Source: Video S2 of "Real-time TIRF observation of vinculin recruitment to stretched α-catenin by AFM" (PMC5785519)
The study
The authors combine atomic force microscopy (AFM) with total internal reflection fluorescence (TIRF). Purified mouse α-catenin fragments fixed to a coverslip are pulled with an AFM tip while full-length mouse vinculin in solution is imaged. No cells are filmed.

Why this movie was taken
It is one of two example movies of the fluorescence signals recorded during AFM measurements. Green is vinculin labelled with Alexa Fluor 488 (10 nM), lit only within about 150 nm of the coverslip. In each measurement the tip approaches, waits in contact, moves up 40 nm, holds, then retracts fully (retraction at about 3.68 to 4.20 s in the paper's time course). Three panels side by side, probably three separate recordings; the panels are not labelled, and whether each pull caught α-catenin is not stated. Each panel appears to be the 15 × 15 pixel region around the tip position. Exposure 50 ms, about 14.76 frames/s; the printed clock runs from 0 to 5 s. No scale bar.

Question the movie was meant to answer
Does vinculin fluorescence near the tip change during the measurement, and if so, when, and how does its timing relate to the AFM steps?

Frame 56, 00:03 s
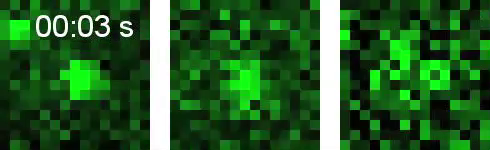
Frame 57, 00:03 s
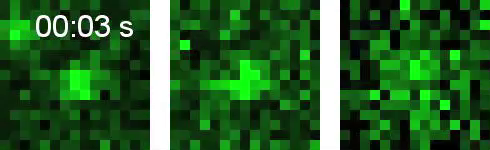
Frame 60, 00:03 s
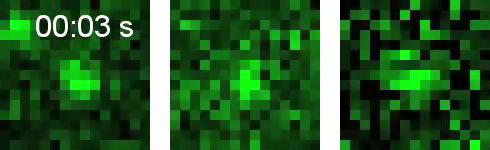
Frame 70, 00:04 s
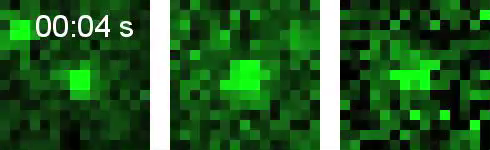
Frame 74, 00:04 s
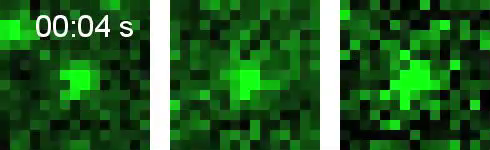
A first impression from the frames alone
Vinculin signal stays after nominal full retraction, the opposite of the companion movie. Frames: the left and middle tip sources persist through the nominal 3.68 to 4.20 s retraction to the end, and the right source becomes compact and brighter during it. No tip source steps down. The notes record that all three companion signals vanish at about 3.7 s. Inference: the two movies may show opposite ends of one broken tether. Vinculin would leave when α-catenin detaches from the glass and stay when it detaches from the tip. Vinculin that stays after the force is gone could hold the M domain open, a short molecular memory of tension. Dye adsorbed to glass here and to the tip there would look the same, and shared timing between the movies is assumed.

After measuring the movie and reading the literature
Lasting vinculin spots match glass sticking already reported
In three of three recordings the vinculin spot stays lit after the probe pulls away, but the source paper already shows this and, from controls without α-catenin, attributes it to vinculin sticking to the glass rather than to a memory of tension.

The first reader saw that vinculin spots in this movie outlast the retraction of the AFM tip, while those in the companion vanish, and proposed two ends of one broken α-catenin tether, perhaps with a memory of tension.

The decisive controls are not in the movies: recordings on glass without α-catenin, longer observation, and force curves paired with each panel. For the first two I depend on the paper's statements; the third is not available.

The observation is real. In 3 of 3 recordings here the tip spot is still present at the end (144 to 140, 120 to 142, 88 to 168 display units), and in 3 of 3 companion recordings it drops to background. The nearly unsaturated rim of each spot shows the same. The right spot brightens but does not clearly become more compact.

The interpretation is not supported. Recruitment to stretched α-catenin should begin after extension at 1.68 s. Two of three largest steps lie outside the hold, at 1.02 s and 4.00 s. Two of three sites already glow before the tip touches, against none of three in the companion. One spot away from the tip persists as well. The companion half was tested too: immediate loss fits better than a gradual fade on a rising tip in 3 of 3 recordings, whatever start time is allowed. That rejects simple riding, given the assumed field, without showing which bond broke.

Some measurements do not sit easily with plain adsorption. The middle spot starts at 2.37 s, inside the hold. The middle and right spots gain signal late, and the right one flares at frames 52-53, so more than one arrival, or an oligomer, may be involved. The left companion spot disappears slightly before nominal retraction, so timing is uncertain by about a frame.

The source paper reports the phenomenon. It calls this movie 'step increases' sustained to the end of measurement and plots matching traces in Fig. 3b. The steps occur with and without extension (17/2264 and 12/2041; p=0.58), on coverslips without α-catenin, and last more than 20 s; the authors attribute them to nonspecific vinculin on the coverslip. This meets two of the first reader's refutation criteria at the level of the class: occurrence on glass without α-catenin, although equal duration there is not tabulated, and no evident relation to extension; rupture type was not reported. Assigning these three spots individually remains inference.

Nearest other work opened is talin-vinculin tweezers, under continuous force. Nothing about persistence is left as new. Verdict: confirmed, already reported, and best explained as nonspecific binding.

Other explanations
1. Opposite ends of one broken tether, with memory (first reader). About 2%. Needs (a) S1 vinculin carried off on the tip and (b) S2 vinculin on α-catenin left on glass. (a) Tested with a free start time: instant loss fits better than riding upward at 500 nm/s through a 150 nm field in 3 of 3 S1 recordings (squared error 4059 v 34381, 8073 v 27201, 9423 v 35042). This assumes an exponential field and a partly saturated display, and does not show what was released: vinculin leaving α-catenin, or a complex quenched or freed into solution. Against a simple reading of S1: the left spot goes slightly early (fit 3.635 s, before the nominal 3.68 s; the others 3.675 s), so timing is good only to about one frame. (b) Pairing with force curves cannot be done; the published class rates and the no-α-catenin control speak against it.
2. Vinculin on unstretched α-catenin near the tip. About 2%. The paper proposes this for 2 unsynchronised square pulses; it does not explain steps on bare coverslips.
3. Tip-promoted adsorption: about 3%, counted inside the best explanation. Needs an unselected off-tip rate, not available.
4. Tip scatter or glow. Under 1%. Pre-contact signal in the left panel does not rise as the tip approaches (r=-0.09), and all spots remain after it leaves. The right panel has r=0.44 over 9 noisy points, which alone would not exclude it.
5. Not retracted by 5 s: under 1%; AFM pulse triggers the camera, programme ends at 4.20 s. Fig. 3 draws the end near 4.4 s, still before the end of the movie.
6. Display or decoding artefact: under 1%; agrees with Fig. 3b traces.

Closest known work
PMC5785519 (source, opened in full): same movies, same S1/S2 contrast, cause assigned with controls. Left as new: nothing about the persistence. Small additions of mine are the pre-contact glow at 2 of 3 sites and the test that S1 signals do not fade as if riding the tip; the latter agrees with the authors' view of dissociation at the start of retraction.
PMC4843013 (opened, passages): same group's AFM work; vinculin reinforces activated α-catenin. The passages read report no vinculin fluorescence after retraction.
PMC10354202 (opened, passages): full-length vinculin on talin R3 under continuous force, bound about 1 h at 8.5 pN, seconds at higher force, weak and matured states. Differs: talin, and not after force release.
PMC10419274 (listing only, not opened): nonspecific binding as a single-molecule artefact.

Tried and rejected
Tested: persistence against S1; an unsaturated rim measure; one- and two-step fits; pre-contact glow and its slope during approach; off-tip spots; repeated frames; instant loss versus tip-riding in S1, with nominal and free start; Fisher tests on published counts.
My first report put the tip-riding test on nominal timing; since the left S1 spot falls slightly before nominal retraction, the free-start fit replaces it. The first reader's 'compact' for the right spot was not supported by width.
Not possible here: pairing with force curves, bare-coverslip recordings, longer observation, unselected off-tip rate, vinculin binding mutants.
Five searches listed no report of vinculin kept on α-catenin after force release; titles and abstracts only.

